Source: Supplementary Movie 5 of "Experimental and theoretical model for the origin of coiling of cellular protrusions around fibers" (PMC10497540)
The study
The authors combine a physical model of an adhering membrane with live imaging to study how the leading edges of cell protrusions behave on fibers. The imaging covers muscle cells on artificial fibers and Schwann cells on axons.

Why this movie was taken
It is one of the Schwann cell-axon examples, cited in the text for the early (pre-myelination) interaction. Dorsal root ganglia from E13.5 mouse embryos carrying the S-MAG-GFP transgene were dissociated and grown as a mixed culture of neurons and Schwann cells, then put in medium that induces myelination. Green: S-MAG-GFP, a myelin-specific membrane protein marking Schwann cell membrane. Red: TdTomato in the cytoplasm of neurons, delivered by lentivirus. Single panel, confocal, 20x objective. The methods give four frames per hour for 65 or 19 h; the 263 frames would fit the longer recording, but no clock is visible in the frames supplied. Scale bar 20 µm. The movie's own caption gives no details, so the exact stage filmed is not certain.

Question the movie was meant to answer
How does the Schwann cell membrane behave along an axon over time?

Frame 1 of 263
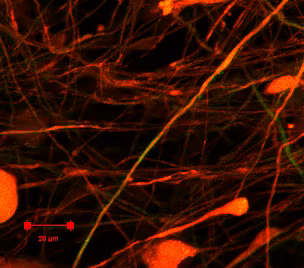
In this culture, sensory neurons from the dorsal root ganglion provide the fibers, and Schwann cells attach to them, spread lengthwise and may eventually wrap them. From other work, axonal neuregulin-1 type III signals through Schwann cell ErbB2/3 to drive this commitment, after the cell pairs one-to-one with a large axon (PMC5479503). MAG is a protein of the Schwann cell membrane facing the axon (PMC7481192) and appears before myelination begins (PMC2565066), so S-MAG-GFP reports where that membrane lies, while TdTomato fills the neuron's cytoplasm. The experiment asks how the membrane's edge advances, retreats or coils as adhesion to the axon competes with the cost of bending and stretching the membrane.

At the start, neurites form a dense mesh among rounded neuronal cell bodies. One long, fairly thick axon carries S-MAG-GFP in two stretches of its lower half: a short one where it leaves the field, and another of almost 20 µm near its middle. Between them, and on the TdTomato-dominated upper part, the membrane signal is weak. Schwann cell membrane therefore already lies along this axon, probably as a thin, uneven process or early sheath; at this resolution, one-sided contact and wrapping look alike. Another Schwann cell process, with little TdTomato, probably follows an untransduced axon. No thick, continuous myelin-like tubes are evident, which fits a pre-myelination stage.

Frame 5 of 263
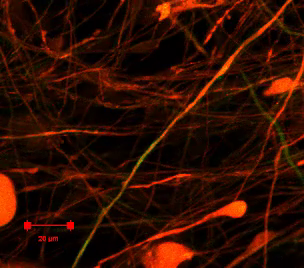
The Schwann cell membrane holds its position on the long axon over these four intervals, about an hour if the stated sampling rate applies. S-MAG-GFP still marks the same lower stretch, with no clear advance into the TdTomato-dominated upper part. A small patch of membrane also stays beside the axon, just below its local swelling, in every frame. Because this patch and the swelling keep their relative positions while the surrounding mesh shifts, membrane and axon probably move as one attached unit. That fits adhesion strong enough to hold the membrane in place, although slow wrapping could go unresolved here. The second Schwann cell process also keeps its course; its upper end varies in clarity, perhaps through small focus changes, so I would not call that extension.

The thin neurites are livelier: small TdTomato-filled swellings shift or change shape between frames, probably varicosities or growth cones being remodelled. The neuronal cell bodies remain intact.

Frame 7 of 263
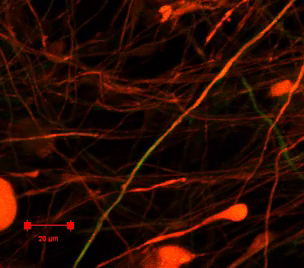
The Schwann cell membrane stays settled on the long axon over these two intervals, about half an hour at the stated rate. S-MAG-GFP still marks the axon around its gentle bend and farther down, with no sustained advance toward the TdTomato-dominated upper part, and the small membrane patch keeps its place below the axonal swelling. This strengthens the case for stable adhesion, though not for wrapping. At the bend, S-MAG-GFP now shows a little more clearly along the axon's margins, but a small focus change could do that.

A nearby neurite behaves differently: its TdTomato-filled end draws back by roughly 2–3 µm relative to the neighbouring bulb-ended process, while its tapered tip becomes a small knob. This is probably retraction, with cytoplasm pulled back as the tip loses its hold, but the tip may instead be leaving the focal plane, since several other neurites fade at the same time.

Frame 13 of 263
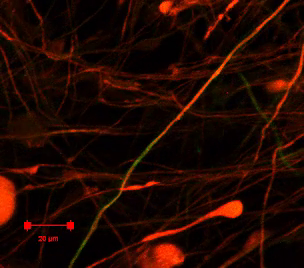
The neurite whose tip began drawing back is now clearly retracting. Its end withdraws about 10 µm toward the long axon relative to the bulb-ended process, in uneven steps over what would be about 1.5 h. The remaining segment stays bright and gathers TdTomato into a short swelling with a tapered tip, which makes loss of focus a poor explanation. Probably its adhesions release and actomyosin tension reels in the shaft, piling up cytoplasm.

The Schwann cell membrane makes no comparable move: S-MAG-GFP still marks the same stretch of axon, with no sustained advance upward. Its signal at the bend becomes more prominent only relative to TdTomato, which dims there while S-MAG-GFP itself does not rise, so this is not evidence of added membrane or wrapping. The axon bends more sharply just below where the retracting neurite meets it, possibly under local tension, and its membrane follows the curve. The small patch near the swelling is no longer distinct, and the second Schwann process dims; both may reflect focus.

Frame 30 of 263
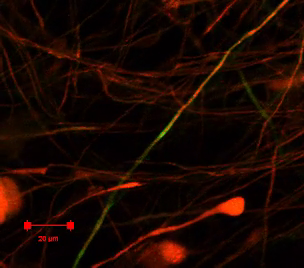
The Schwann cell membrane now probably advances along the axon. The upper end of its strong S-MAG-GFP stretch creeps roughly 10 µm toward the TdTomato-dominated part, closing on the point where a neurite crosses the axon, which barely moves. Over about 4 h at the stated rate, this averages about 2.5 µm/h, almost all of it after frame 15, so earlier notes were too brief to reveal it. The short membrane stretch at the lower end shifts the other way by about 5 µm, so the membrane may be spreading in both directions, unless it is only being redistributed. Adhesion to the axon, perhaps aided by actin-driven protrusion, would favour such spreading. S-MAG-GFP becomes brightest near the advancing end, suggesting membrane accumulating or overlapping there. Redistribution of S-MAG-GFP within membrane already present higher up remains possible, and no coil is resolved.

The axon's bend relaxes by about frame 21, perhaps as local tension eases. The retracting neurite stalls meanwhile, its end beaded into swellings joined by thin strands; between frames 27 and 30 it draws back several micrometres and consolidates into one tapered segment. Its withdrawal is therefore stop-and-go, as expected if attachments give way intermittently.

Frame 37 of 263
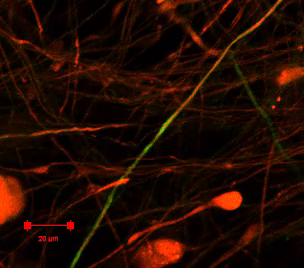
A thin neurite crossing the second Schwann cell process breaks up within a single interval, about 15 min at the stated rate. At frame 30 TdTomato fills its upper shaft continuously; by frame 31 only separate beads remain, and a few persist as rounded remnants while a lower segment stays intact. That is probably local axonal fragmentation, perhaps after cytoskeletal collapse or tension; a focus shift alone would not leave isolated beads. The Schwann process survives the loss and appears longer and clearer, so this neurite was probably not its main support, though focus may add to the apparent length.

On the long axon, the Schwann membrane finishes its advance: its bright end gains perhaps another 2–3 µm. The short stretch near the lower end shifts a few micrometres farther the other way, again as if membrane spreads in both directions. S-MAG-GFP becomes more evenly strong behind the upper end, perhaps as membrane redistributes.

The retracting neurite withdraws another 4–5 µm and its tip turns blunt. The bulb-ended process thins beyond a sharpening swelling at its opposite end, suggesting cytoplasm gathering there.

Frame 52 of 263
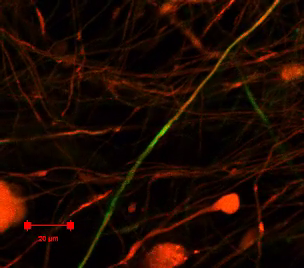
The Schwann cell membrane has probably paused. After its earlier creep, the upper end of the strong S-MAG-GFP stretch stays near the same neurite crossing for what would be almost 4 h. The membrane beyond it may be held back by weaker adhesion or a limited membrane supply. S-MAG-GFP sometimes looks broader around the TdTomato core, but its width fluctuates between frames, so wrapping remains unproven. The second process loses both visible ends again, so its earlier apparent lengthening was probably focus.

The retracting neurite withdraws completely from the long axon. Its tip still overlaps the axon until about frame 42, then clears it and thins to a taper by frame 52. The Schwann-covered axon stays continuous, so that contact was not needed to hold the membrane.

Other neurites remodel independently: one in the central bundle elongates its swelling and shows a sharp elbow from frame 45, while a neurite near the second Schwann process gains bright varicosities late, perhaps from local cytoskeletal or transport changes. The rounded axonal remnants disappear by frame 49, cleared or out of focus.

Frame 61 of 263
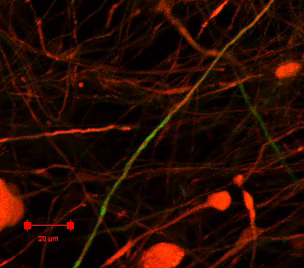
The beaded neurite near the second Schwann process now breaks. Its shaft parts just above the upper varicosity by frame 53, and TdTomato collects in the lower stump, which becomes a blunt, swollen club. By frame 59 a round bulb also appears at the end of the facing segment, leaving a gap of a few micrometres. The varicosities noted earlier were thus probably early signs of failure, with cytoplasm pooling as tension or cytoskeletal collapse severed the shaft. Both pieces stay bright, so neither has fragmented yet.

The neurite that had left the long axon withdraws roughly another 10 µm, mostly after frame 55, and thins.

On the long axon, the Schwann cell membrane spreads its strong S-MAG-GFP over a longer stretch by frames 57–59, often along both margins of the TdTomato core, then looks thinner and patchier at frame 61. Membrane may be redistributing around the axon, but focus also shifts here. A compact S-MAG-GFP spot also forms lower on the axon by about frame 57, probably a local fold or cluster. The upper end gains at most a few micrometres, so the pause largely continues.

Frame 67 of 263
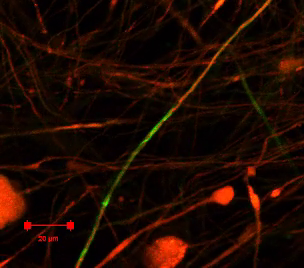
The Schwann cell membrane stays paused on the long axon for what would be another 1.5 h. S-MAG-GFP is strong again by frame 63 and meets the TdTomato-dominated part at a fairly sharp boundary, which moves little beyond the drift of its surroundings. The patchiness at frame 61 was therefore probably a focus effect rather than membrane loss. Membrane signal still lies along or across the axonal core in places, but no coil is resolved.

The damaged neurite changes more. Its upper bulb shrinks and dims, while the facing stump tapers toward it, with a faint strand between them by frame 67. The earlier break may thus have been incomplete, leaving a thin tether. Nearby, another neurite shows a small swollen end from frame 62 that becomes plumper by frame 67; this is probably a retraction bulb, though a focus change at its first appearance could have revealed it.

The neurite that had left the long axon dims at its tip, but a faint shaft persists, so further retraction is uncertain.

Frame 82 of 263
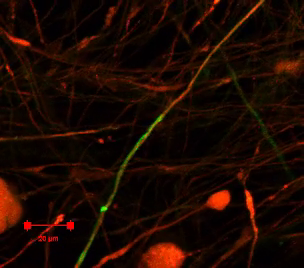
The Schwann cell membrane stays paused on the long axon for what would be almost 4 h, but concentrates in small foci. The lower patch of S-MAG-GFP, already compact, grows brighter as the axon kinks there around frame 72, and stays bright as the kink eases after frame 75. The membrane's upper end also gains a bright spot by about frame 77 without a clear advance beyond drift. These spots are probably local folds or overlaps, though clustered S-MAG-GFP would look similar. Near the upper end, the signal runs along different margins of the TdTomato core, compatible with an oblique path, but no coil is resolved.

The damaged neurite's upper bulb rounds into a sphere on a thin neck, then fades by frame 82 as the lower stump slims, suggesting cytoplasm redistribution or loss. The nearby retraction bulb gives way to slender beads by frame 82. Beside the lower Schwann-covered stretch, another neurite swells near its end from about frame 75 while its continuation fades, probably another retraction.

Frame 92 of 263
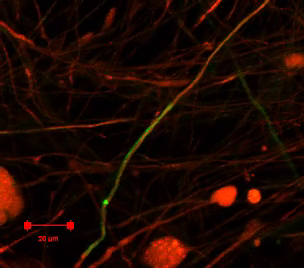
The damaged neurite beside the second Schwann process now fragments. Its lower stump stays elongated and connected through frame 87, but by frame 89 the shaft below it has parted and the upper strand has broken into small beads. The freed TdTomato-filled segment shortens to an oval by frame 90 and a sphere by frame 92, while the piece below shrinks to a small bead. This is probably axonal degeneration: once the cytoskeleton no longer holds the shaft's shape, membrane tension rounds each sealed piece. The retained TdTomato shows that the largest fragment has not lysed. The neighbouring bulb-ended process stays intact, so the damage is local.

The long axon buckles into a sharp elbow below the lower S-MAG-GFP focus, mostly after frame 90, probably from slack or a local pull. The Schwann membrane bends with it and continues roughly 10 µm past the elbow, consistent with firm adhesion. Its upper bright spot softens into a smoother signal, probably as membrane redistributes, and its upper end moves about 3 µm farther from the lower focus, so the pause may be ending.

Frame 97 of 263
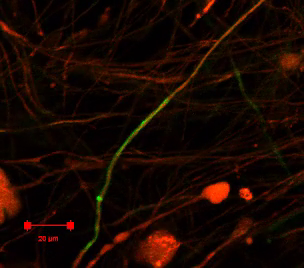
The sealed axonal fragment now breaks down. It elongates by frame 93 and puts out a short tail by frame 94. By frame 95, within about 45 min at the stated rate, it is compact and irregular, with dark pockets that exclude TdTomato. These are probably vacuoles or swollen organelles, as its cytoplasm degenerates. TdTomato remains in the rest, so lysis is at most partial. Engulfment by another cell is possible, but no S-MAG-GFP-marked membrane surrounds it. The small beads nearby fade.

The neighbouring bulb-ended process keeps its bulb, but its shaft gathers TdTomato into two oval swellings by frame 97, probably from transport failure or uneven tension. My view of this process as spared may need revising, although its shaft has not visibly broken.

On the long axon, the Schwann membrane's upper end gains perhaps another 1–2 µm from the lower focus, in line with a slow creep of about 1 µm/h, though such a small step is near the limit of what can be measured. The elbow slides several micrometres farther from that focus by frame 94, then partly returns; the membrane follows, again suggesting firm attachment.

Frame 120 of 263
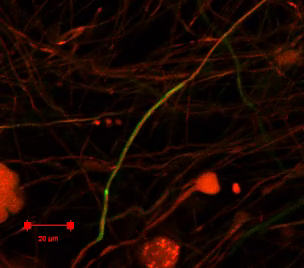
The Schwann cell membrane keeps advancing. Measured from the lower S-MAG-GFP focus, which largely removes drift, the upper end gains about 5–6 µm over what would be almost 6 h, close to 1 µm/h. It also nearly reaches a neurite crossing that lay about 15 µm ahead; the crossing slides toward the focus meanwhile, so it is not a fixed mark. The upper bright spot smooths out as this happens, so stored or folded membrane may be feeding the spread, although brightening of membrane already there could look similar. At the other end, membrane that ran 6–8 µm past the elbow draws back, reaching the elbow by about frame 118 and leaving bare axon beyond. Sharp curvature may make that stretch costly to hold, but the movie does not report the cause.

A neurite approaching the long axon swells by frame 101 and ends as three separate beads by frame 120, probably local fragmentation. The sealed fragment loses its dark pockets and shrinks to a smooth oval, so it condensed rather than lysed. The bulb-ended process smooths its two swellings without breaking; they were probably reversible, not the start of degeneration.

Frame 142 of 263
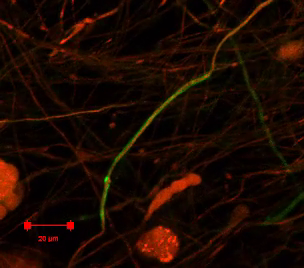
The Schwann-covered stretch of the long axon lengthens by about 6 µm over what would be 5.5 h, measured from the lower S-MAG-GFP focus to the upper end. The neurite crossing moves away from that focus by nearly as much, so the axon and its membrane may be sliding or stretching together rather than the edge advancing over new axon. The axon develops a sharp bend just above the membrane's upper end, from about frame 127. With the lower elbow also near a membrane end, the sheathed part may be stiffer, although that elbow formed while membrane still ran past it. The lower membrane edge falls a few micrometres short of the elbow by frame 142. No coil is resolved.

A third Schwann process becomes distinct near the club-ended neurite by frame 134, then draws its tip back roughly 10 µm by frame 142, probably as exploratory contact fails.

The bulb-ended process empties its bulb into its shaft, which thickens into a spindle while both ends draw in. TdTomato is retained, suggesting cytoplasmic flow and retraction, without lysis. The sealed fragment shrinks and fades, probably degraded.

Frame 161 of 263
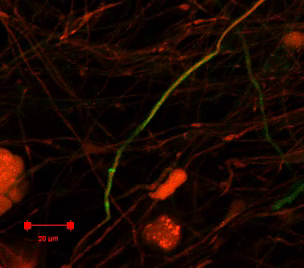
A neurite running up to the Schwann-covered stretch of the long axon fragments. TdTomato fills it continuously at frame 142, but by frame 145, within about 45 min at the stated rate, only a row of beads remains along its track. The beads thin out and are nearly gone by frame 158. This is probably axonal degeneration, with the shaft severed into beads that are then degraded or lose TdTomato. The long axon and its membrane remain continuous, so the loss is selective.

The distance from the membrane's lower S-MAG-GFP focus to the upper bend grows by roughly 4–5 µm, again near 1 µm/h, but the bend moves too and the signal there weakens relative to TdTomato, so stretching is as likely as advance. The third Schwann process keeps drawing back, by roughly another 8 µm after allowing for drift, so attachment there is less stable than on the long axon.

The bulb-ended process contracts from about 32 to 20 µm, and its taper becomes blunt by frame 161. With no clear shaft at either end, it may now be an isolated fragment rounding up, rather than a retracting process as I suggested earlier.

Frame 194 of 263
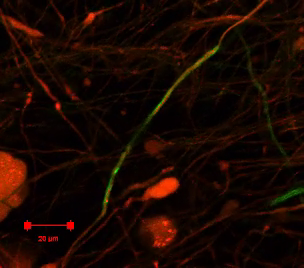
The Schwann cell membrane nearly holds its length on the long axon over what would be about 8 h. From its persistent S-MAG-GFP focus, the distances to the upper bend (about 74 µm) and lower elbow (about 22 µm) change by only 2–3 µm, so the edge has almost stopped. The upper bend opens by frames 167–172, then re-forms at the membrane's end from frame 177, compatible with the covered axon being stiffer than the bare part. A second focus near the lower end softens by frame 183 without vanishing, perhaps as a fold flattens or clustered S-MAG-GFP spreads. S-MAG-GFP sharpens at the upper end by frames 189–194 and lies on different margins of the axonal core, compatible with an oblique path, but no coil is resolved. The third Schwann process withdraws to about frame 171, then slowly extends again by roughly 9 µm.

The spindle-shaped neurite remnant shortens to about 17 µm. By frame 194 its tapered neck appears to join a thin beaded strand, which weakens my isolated-fragment reading: it may be a tethered retraction bulb, unless another neurite simply overlaps it.

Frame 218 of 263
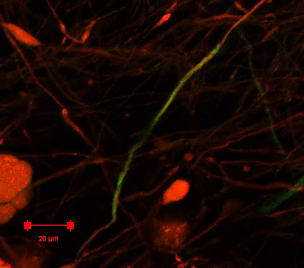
The Schwann cell membrane keeps its length on the long axon for what would be another 6 h: S-MAG-GFP still spans about 95 µm between its two ends, so neither edge clearly advances. The upper bend opens by frame 218 while the lower elbow sharpens where the membrane stops, so slack or tension probably shifts along the axon. The bright focus fades and spreads, suggesting a flattening fold; no coil is resolved.

The third Schwann process, near the rounded neuronal cell body, is livelier. Its tip extends about 17 µm by frame 206, roughly 5–6 µm/h, then withdraws about 13 µm, most of that gain, by frame 218. A bright knob at its tip in frame 216 suggests membrane piling up as it pulls back. This second excursion resembles exploratory protrusion and retraction, although the later blur makes focus a partial alternative.

The spindle-shaped remnant loses its neck by frame 214 and becomes pear-shaped, while the strand beneath persists. Any tether has probably released, or the two merely overlapped. Another neurite swells into a club, then slims by frame 218 without breaking, suggesting a reversible cytoplasmic build-up.

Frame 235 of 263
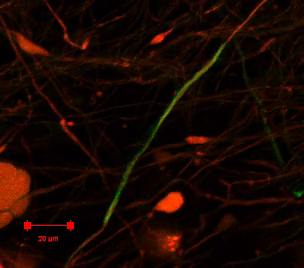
The Schwann cell membrane stays paused on the long axon for what would be about 4 h, but the covered stretch straightens. Its lower elbow opens, mostly by frame 224, and its ends move about 4–5 µm farther apart in a straight line, whereas the length along the axon gains at most about 3 µm. Tension has therefore probably taken up slack, with little edge advance. Faint S-MAG-GFP bulges from one side midway along, perhaps loose membrane or part of the cell body; no coil is resolved.

The third Schwann process retracts further. Its tip hooks by frame 229 and by frame 232 is a bright knob, about 13 µm back from frame 227, roughly 10 µm/h. The concentrated S-MAG-GFP suggests membrane piling up, so focus alone is a poor explanation.

The pear-shaped remnant regains a tapered neck pointing along a thin strand, so my earlier view that its tether had released is probably wrong. Another neurite swells from frame 227 and becomes blunt by frame 235, probably a new retraction bulb.

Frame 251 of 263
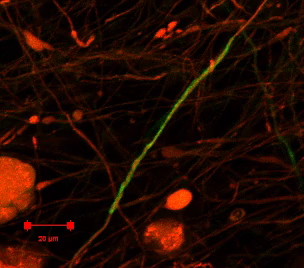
The Schwann cell membrane stays paused on the long axon for what would be another 4 h. S-MAG-GFP still spans about 99 µm in a straight line, and both ends move together with the drift, so neither edge advances. The faint bulge midway along persists and travels with the axon, so it is probably attached Schwann membrane. A TdTomato-rich spot sits on the covered stretch near its upper end, brightest at about frames 245–251, probably a swelling in a neurite crossing there. No coil is resolved.

Nearby neurites fail in different ways. The small spindle-shaped swelling above the covered stretch splits into TdTomato-filled pieces by frame 245, partly rejoins, and is in several pieces again at frame 251, probably local axonal fragmentation. A club-shaped bulb beyond the pear-shaped remnant becomes mottled from frame 241 and a hollow ring by about frame 247, probably through vacuolation or loss of cytoplasm. The neurite I called a new retraction bulb elongates and thins until only a strand remains, so its swelling was probably transient, though focus may contribute. The pear-shaped remnant rounds into an oval by frame 243 and keeps its TdTomato, so it has not lysed.

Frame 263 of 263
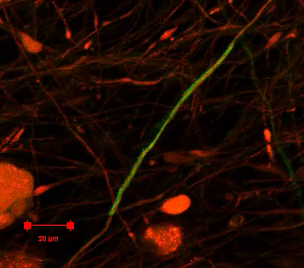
The Schwann cell membrane ends the movie paused and firmly attached to the long axon. S-MAG-GFP still spans about 98 µm in a straight line over what would be 3 h, and the side bulge persists. The signal lies along both margins of the TdTomato core in places, compatible with wrapping, but no coil is resolved. Overall, this edge made one early gain, a later slow and fairly steady one, partly inseparable from axon movement, and then stopped; adhesion probably holds it while membrane supply or tension limits spreading.

Unsheathed neurites keep remodelling. One with a hooked end breaks between about frames 255 and 259, leaving a bulb-tipped stump and a separate oval fragment. A neurite beside the second Schwann process gathers TdTomato into a bulb from frame 253, with a second swelling below it by frame 263, probably from disturbed transport. The split spindle looks lobed at frame 258 but ends as one smaller tapered body with a bead beside it, so its main part may never have severed fully. The oval remnant keeps its TdTomato and the hollow ring persists.

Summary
In this culture, Schwann cells adhere to sensory axons and spread along them; adhesion favours spreading, while membrane tension, bending and limited membrane supply oppose it. The times below assume 15 min per frame, because no clock is visible. On the long axon, S-MAG-GFP first marks two stretches with weak signal between them, which fills in by about 17 h. The upper membrane edge probably crept about 12 µm between about 4 and 9 h, while the lower stretch shifted the other way, then paused until about 20 h as S-MAG-GFP gathered into foci. From about 20 to 40 h the covered stretch above a persistent focus lengthened by about 20 µm, fairly steadily at near 1 µm/h, partly inseparable from axon movement. Membrane that ran past the lower elbow drew back to it by about 29 h. Growth then tapered off, and both ends stayed paused to about 65 h, spanning roughly 95–100 µm; the membrane followed the axon through its bends. A third Schwann process withdrew, re-extended and withdrew again over about a day. Many unsheathed neurites meanwhile retracted, swelled, beaded or fragmented, although some swellings proved reversible.

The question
The movie answers this partly. The Schwann membrane stays attached to the axon for the whole recording, and its edge moves slowly: a probable advance at frames 15–35, a pause, slow lengthening from about frame 80 to 161, then near arrest to frame 263. Its ends behave differently, with gain above and loss below (compare frames 92 and 161). Not every process is so steady: the third draws back at frames 134–171, extends at 5–6 µm/h by frame 206 and draws back again by frame 232. S-MAG-GFP lies on different margins of the TdTomato core in frames 92, 194 and 263, which is compatible with wrapping, but this resolution shows no coil or edge shape around the axon.

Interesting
First, the upper edge gains axon while membrane below the elbow is lost (frames 92–161). One Schwann segment may be shifting along the axon, or two neighbouring membranes may be changing independently. Confidence is low to moderate; sparse labelling of single Schwann cells, with fiducial marks on the axon, would separate these.

Second, the axon repeatedly bends at the ends of the covered stretch (frames 127–218). The membrane may stiffen the axon, concentrating bending where it stops. But the lower elbow formed while membrane still ran past it (frames 91–114), so there the edge may instead have retreated to the bend, and neighbouring neurites could pull at both places. Confidence is low to moderate; micropipette deflection of covered and bare segments, or laser-cutting the crossing neurites, would test it.

Third, TdTomato becomes granular in the lower neuronal cell body from about frame 97 (frames 120, 161) while several unsheathed neurites fragment. This could reflect lysosomal accumulation or neuronal stress, and the covered axon's survival could mean Schwann protection. In other cocultures, Schwann cells slowed the degeneration of cut axons whether or not they had been induced to myelinate (PMC10546878). Confidence is low, given one covered axon and possible phototoxicity. Lysosome and viability dyes, unimaged controls and many covered–bare pairs would help.

